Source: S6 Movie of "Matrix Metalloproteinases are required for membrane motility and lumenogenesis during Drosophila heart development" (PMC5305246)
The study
Mmps are proteases that digest extracellular matrix. Drosophila has two, secreted Mmp1 and membrane-anchored Mmp2. The authors use mutants, knockdown and overexpression to test what each does while cardioblasts, the heart-forming cells, migrate as two bilateral rows towards the dorsal midline and build the heart tube.

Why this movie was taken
It is the mmp1 mutant in a set of live recordings comparing collective cardioblast migration between wildtype and mmp genotypes. Green is tail-up-GFP, marking cardioblast nuclei; red is the actin-binding reporter Moesin-mCherry driven by mef2-GAL4 (heart and body wall muscle cells), which shows cell outlines and protrusions. In the paper, thin protrusions are called filopodia and sheet-like ones lamellopodia. Single panel, live embryo, dorsal view, posterior to the right. Each frame is a Z projection of a 20–30 µm confocal stack (1 µm steps), one per minute; the printed clock runs from 0 to 29 min. Scale bar 25 µm.

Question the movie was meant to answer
In an embryo lacking Mmp1, how do the cardioblast rows move and stay organised, and what protrusive activity is seen at their leading edge?

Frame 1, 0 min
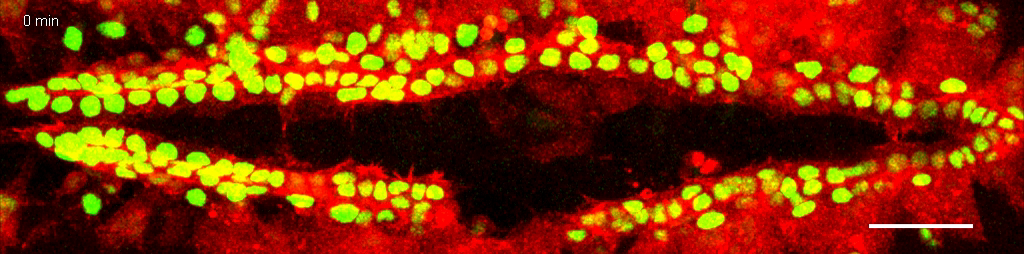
The embryo is building its heart: two bilateral rows of cardioblasts migrate collectively to the dorsal midline, where each normally meets its contralateral partner and encloses a lumen. The cells of a row stay attached to their neighbours while their medial edges extend actin-rich protrusions, which probably sense the path and help make first contact. The cells travel along extracellular matrix, which must support adhesion and signalling yet be remodelled. This embryo lacks secreted Mmp1 but should retain membrane-anchored Mmp2, so the movie asks whether losing one protease alters row order, advance or leading-edge activity.

Migration is under way but incomplete. The rows have drawn close anteriorly and nearly meet posteriorly, while roughly 20 µm or more still separates them mid-embryo. Tail-up-GFP nuclei are unevenly packed, lying side by side in places and bunched two or three deep in others; some of the more lateral ones may be other tail-up-expressing cells. One row is interrupted midway, either by a true break or because cells lie outside the imaged depth. Moesin-mCherry shows the leading edges are active: thin filopodia reach from one row into the gap, and the facing row bears a broader, lamellopodium-like patch fringed with spikes. One frame cannot show whether any of this departs from wildtype.

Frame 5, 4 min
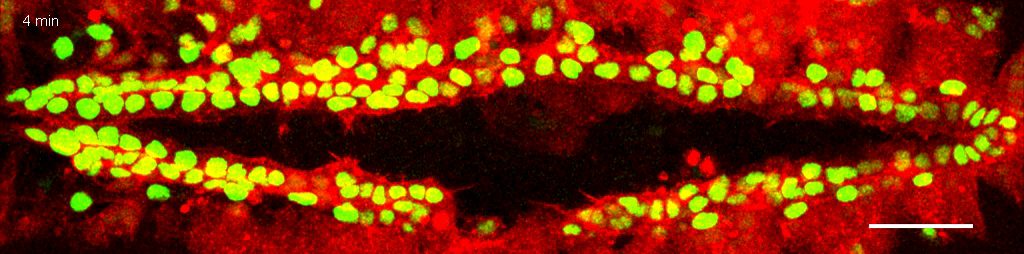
One cardioblast row is being carried inward while its partner waits. Over four minutes the uninterrupted row moves about 2 µm medially along its anterior and middle stretches, neighbours in order, and the tail-up-positive cells flanking it move by the same amount. The row is therefore probably riding with the tissue beside it; wildtype heart precursors likewise accompany the dorsal ectoderm before migrating independently (PMC5606597). The facing row hardly moves. Mid-embryo the open space barely shrinks, from about 21 to 20 µm, because the nuclei advance within a broad margin whose edge stays almost where it was.

That edge still remodels continuously. The long anterior filopodium shortens, the facing row's fringed patch narrows, and a small spiked protrusion forms on the opposite row. This minute-scale turnover suggests rapid actin assembly and retraction, so losing Mmp1 does not abolish protrusive activity.

Posteriorly, where fine processes bridged the rows at the start, the small pocket behind them appears to close, consistent with contact spreading along the rows. The interrupted row stays interrupted, but thin protrusions now extend from both sides of the break, so the cells there remain active.

Some rounded tail-up-positive cells lateral to the rows shift anteriorly, one by roughly 9 µm, independently of the cardioblasts. This supports their being a different cell type, perhaps pericardial cells.

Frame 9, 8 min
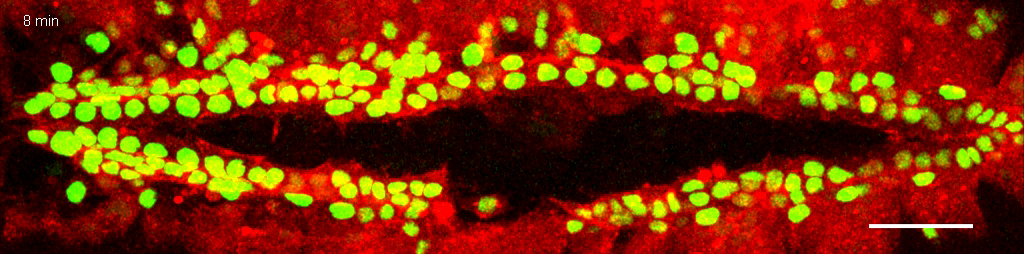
The rows are closing from the anterior end while the mid-embryo lags. Moesin-mCherry-rich cell edges now fill more of the space between the anterior rows, and the open gap's front end has moved back by roughly 6 µm. This resembles zippering, in which each contact brings the next pair within reach, though projection cannot prove adhesion. Mid-embryo both sides now contribute: the uninterrupted row advances 1–2 µm and the facing anterior segment about 1 µm, still in order. The nuclei at the widest point remain more than 30 µm apart.

Protrusions remain brief: one row loses its small spiked protrusion, and the facing row's fringed patch flattens by 8 min. A thin anterior filopodium persists and lengthens into the narrowing gap.

The break is not empty. A tail-up-positive cell within it moves medially about 5 µm, faster than its neighbours, so it may be a straggler rejoining the row. Its nucleus also brightens, so it may partly be rising into the imaged depth.

Beside the posterior segment, two rounded Moesin-mCherry-rich bodies that had lain free in the gap move about 3 µm onto the leading edge by 7 min, while that edge itself gains little. The segment may be taking up debris or a stray cell, or they may be migrating blood cells touching down; neither label identifies them.

Lateral cells do not simply drift anteriorly: one moves about 6 µm medially to abut the row, as a pericardial cell might.

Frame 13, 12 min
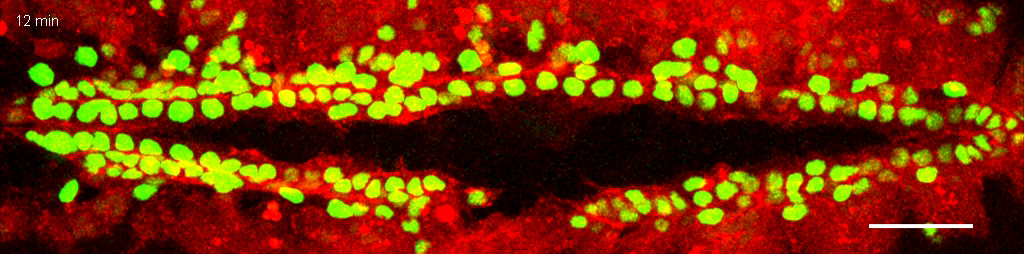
The mid-embryo cardioblasts are now doing most of the advancing. The uninterrupted row moves about 2 µm medially as a sheet, neighbours in order, roughly 0.5 µm/min, while cells flanking the break on the facing side gain about 1 µm. The nearly joined ends change little. The gap's anterior end moves no further back, so the earlier zippering there may partly have reflected transient protrusions rather than stable adhesion.

Leading-edge contacts look exploratory. The long anterior filopodium shrinks from 9 min, when spiky protrusions from both rows face each other further back; these then shrink without visibly meeting or drawing the rows together. These cells can clearly protrude, but whether reach, adhesion or something else limits closure cannot be told from this.

At the break, the straggler shifts about 3 µm forward and medially towards the row's anterior segment, while the posterior segment extends filopodia into the space. The two rounded Moesin-mCherry-rich bodies on the posterior segment's edge separate and sink among its nuclei, so they have entered or slid under the row rather than merely touched it. Lateral cells beside the anterior rows keep moving independently, one by about 5 µm.

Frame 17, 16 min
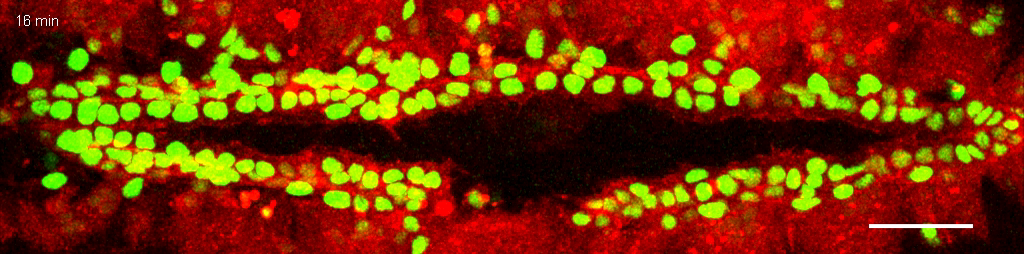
The rows' advance is uneven: the uninterrupted row, which led over the last interval, now holds almost still mid-embryo, while both segments flanking the break in the facing row move medially by nearly 2 µm. Neighbours stay in order, so each segment still moves as a unit, but the two sides do not advance in step.

The posterior segment beside the break sends a broad, branched protrusion into the gap at 14 min; it thins to a spike and is gone by 16 min, without pulling the segment's edge across. From 15 min, a short spike also extends from the uninterrupted row's anterior part.

The straggler has stalled in the break, weakening the idea that it is rejoining. Compact Moesin-mCherry-rich granules now sit against its nucleus, with smaller ones trailing behind. It could be fragmenting, or carrying debris as a blood cell does, but nothing here reports death or engulfment.

At the anterior end, the foremost nucleus of the interrupted row fades from view and those behind crowd together; the opposite tip also dims. These cells are probably moving below the imaged depth rather than dying. The joined posterior end hardly changes.

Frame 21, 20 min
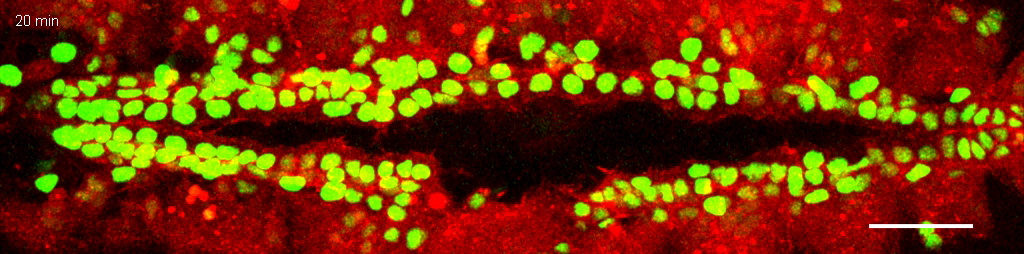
The interrupted row is the one moving again. Both of its segments shift medially by about 1–2 µm, as does its anterior tip, while the uninterrupted row mid-embryo stays almost still. Not all of this is migration. The lateral tail-up-positive cells outside the interrupted row move in the same direction by a similar amount, and the facing anterior tip shifts about 1 µm the same way, away from its partner. Part of the one-sided advance is therefore probably a sideways shift of the anterior heart or carriage by neighbouring tissue; the straggler alone stays put. Neighbour order holds, so without Mmp1 the cardioblasts still move as coherent units.

Anteriorly, the rows close further. From 18 min Moesin-mCherry-rich edges occupy the foremost part of the gap, moving its front back by roughly 10 µm, so the closure that had slowed has resumed.

The break is not healing: the anterior segment's last nucleus moves forward as well as medially, widening it by about 2 µm. The uninterrupted row's spike shrinks, while by 19–20 min the posterior segment extends new filopodia from its free end into the gap. These cells remain exploratory, but reach no visible partner.

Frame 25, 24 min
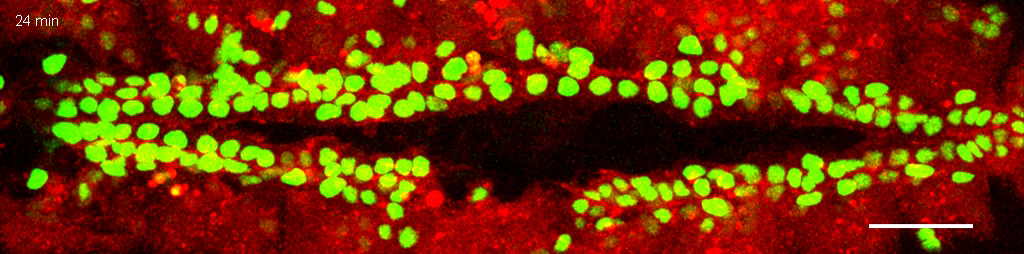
The rows are closing again from both sides, but not along their whole length. The uninterrupted row, almost still over the last interval, moves medially by about 0.7 µm mid-embryo and 1–2 µm further back, together with the cells flanking it. The facing anterior segment gains nearly 1 µm, while the posterior segment, which had been advancing, now pauses. The mid-embryo nuclei remain more than 25 µm apart, and neighbour order holds. Wildtype cardioblasts step back and forth with a period under two minutes (PMC13227416). The imbalance here lasts longer and is shared with flanking cells, so uneven pull from attached tissue is a likelier cause than the cardioblasts' own stepping.

At the anterior tip some opposing nuclei almost touch, consistent with tightening contact. Large tail-up-positive cells ahead of and lateral to the tips shift 2–4 µm anteriorly without them, so they move independently of the rows.

The break stays close to 40 µm wide. The straggler moves about 2 µm medially by 22 min, then stalls again, keeping pace with the migration without rejoining a segment. The posterior segment's free end raises a tuft of filopodia at 23 min that largely retracts by 24 min, again without capturing a partner.

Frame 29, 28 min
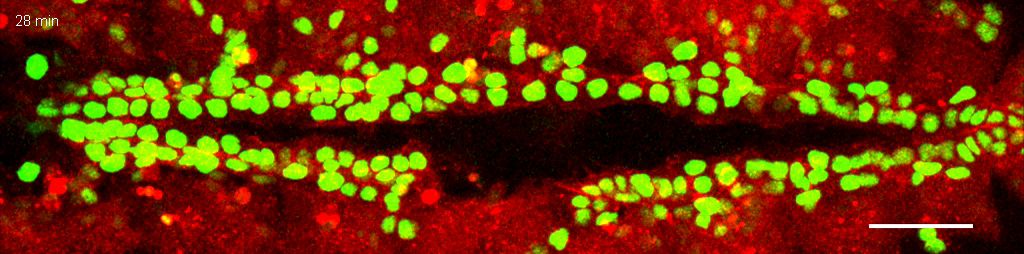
Both rows keep closing as coherent sheets. The uninterrupted row moves medially by about 0.7 µm mid-embryo, and both segments of the facing row by about 1 µm, the posterior one having resumed after its pause, all with neighbours in order. At this pace, about 0.2 µm/min per side, the middle will still be open when the recording ends a minute later. Without Mmp1 the cells can still advance together, but only a wildtype embryo could show whether they are slow.

The straggler is lost from the break. Its nucleus narrows at 25 min, dims at 26 while sliding back by about 3 µm, and has almost faded by 27. From 25 min a compact, rounded Moesin-mCherry-rich body with a trace of tail-up-GFP sits about 6 µm away from it and persists. The nucleus may have sunk below the imaged depth, and the body may be shed from it or be an engulfed remnant; death is possible but unreported. Either way the cell does not visibly rejoin the row, and the break stays near 40 µm.

The posterior segment's free end retracts its filopodia, then raises short ones again by 28 min, so repeated probing continues without a partner. The anterior tips, already close, hold nearly still.

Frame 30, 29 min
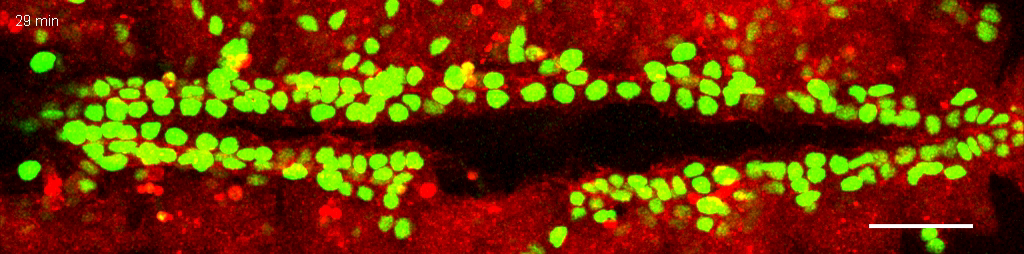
The rows gain only about half a micrometre or less per side in this last minute, so the heart is still unassembled when the recording ends. Mid-embryo, opposing nuclei remain more than 20 µm apart across the widest gap, and the break stays near 40 µm with neighbour order unchanged on either side. The posterior segment's free end has again pulled back most of its short filopodia.

At the anterior tip, both rows shift about 0.5 µm the same way, which is probably tissue movement rather than closure, although one opposing pair of nuclei now almost touches. A nearby large tail-up-positive cell tilts and moves 1–2 µm back towards the rows, reversing its earlier forward drift.

Over the whole movie, cardioblasts lacking Mmp1 remain collective and protrusive, advancing slowly and unevenly. Mmp1 is therefore not essential for movement or filopodia here; the break could reflect its loss or individual variation, and only comparison with wildtype embryos can decide.

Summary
The embryonic heart forms when two rows of cardioblasts move as attached sheets to the dorsal midline, probing ahead with actin-rich protrusions until contralateral partners adhere. Here the posterior ends are nearly joined at 0 min and the anterior rows draw together, with a pause, while the middle stays open. Across the widest stretch opposing nuclei come from about 38 to 24 µm apart, and beside the break from about 24 to 12 µm. Each side gains roughly 5–7 µm, about 0.2 µm/min. The open space shrinks less mid-embryo, from about 21 to 16 µm, because the uninterrupted row's nuclei move up towards a leading edge that barely advances. The sides take turns: the uninterrupted row does most of its moving by 12 min, the facing row after 4 min and mainly at 12–20 min. Flanking cells move with each row and the anterior heart shifts sideways at times, so tissue movement explains part of this alternation. Neighbour order holds within segments, but one row stays interrupted throughout. Filopodia and broader protrusions appear and retract within minutes, mostly without capturing a partner. The heart is still open at 29 min. Membrane-anchored Mmp2 may provide some remaining matrix digestion, though nothing here tests that.

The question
Largely answered for this embryo. Without Mmp1, both rows advance medially as coherent sheets, so Mmp1 is not essential for collective movement. They are slower than in the wildtype movie of the same set: from similar starting areas, the gap falls by 24 min to about a quarter there but only to about 60% here. Wildtype nuclei close by 15–17 µm over 28 min, against about 12 µm here. Published wildtype cardioblasts move at about 0.38 µm/min (PMC13227416). Organisation is also poorer: wildtype rows are mostly single file and unbroken, whereas here nuclei bunch and one row has a break, already present at 0 min. A review likewise describes less organised migration in Mmp1 mutants (PMC5606597). Uneven contributions from the two sides are not specific to the mutant, since the wildtype rows also differ. Leading edges make thin filopodia (0 and 8 min; at the break, 19–20 and 23 min) and occasional broad, lamellopodium-like protrusions (0 and 14 min), all short-lived. Their density along the edge is close to wildtype and somewhat higher than in the mmp2 mutant movie. With one embryo per genotype these comparisons are only suggestive, and lumen formation is not reached.

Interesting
First, the row does not heal its break: it stays 37–41 µm between flanking nuclei despite repeated probing. Weakly tail-up-positive pairs occur in wildtype rows and are probably the ostial cells, but the break differs because Moesin-mCherry outlines are missing too. Cardioblasts may need a neighbour within reach, or matrix may block rejoining. I am confident of the persistence, unsure of the cause. Deeper stacks with a membrane marker, and laser-made breaks in wildtype and mutant, would test this.

Second, the straggler in the break gathers Moesin-mCherry-rich granules by 14–16 min, and its nucleus fades at 26–27 min while a rounded body remains nearby. It may be dying, sinking, or a cell carrying debris. Tail-up-positive cells also trail laterally from the anterior segment's free end, and may be pericardial. Confidence is low; a pericardial marker and a caspase reporter would distinguish these.

Third, rounded Moesin-mCherry-rich bodies appear within and beside the rows. One sits at the break from 0 to 29 min, and two lying free in the gap move onto the posterior segment by 7 min and in among its nuclei by 12–14 min. They could be dying mef2-lineage cells, or corpses taken up by the row or by haemocytes. A motile, collagen IV-rich cell, probably a haemocyte, does occupy the gap in the paper's other mmp1 movie, and haemocytes could also influence matrix. The uptake-like movement is clear, the identities a guess. Haemocyte and apoptosis markers, compared across genotypes, would test this.

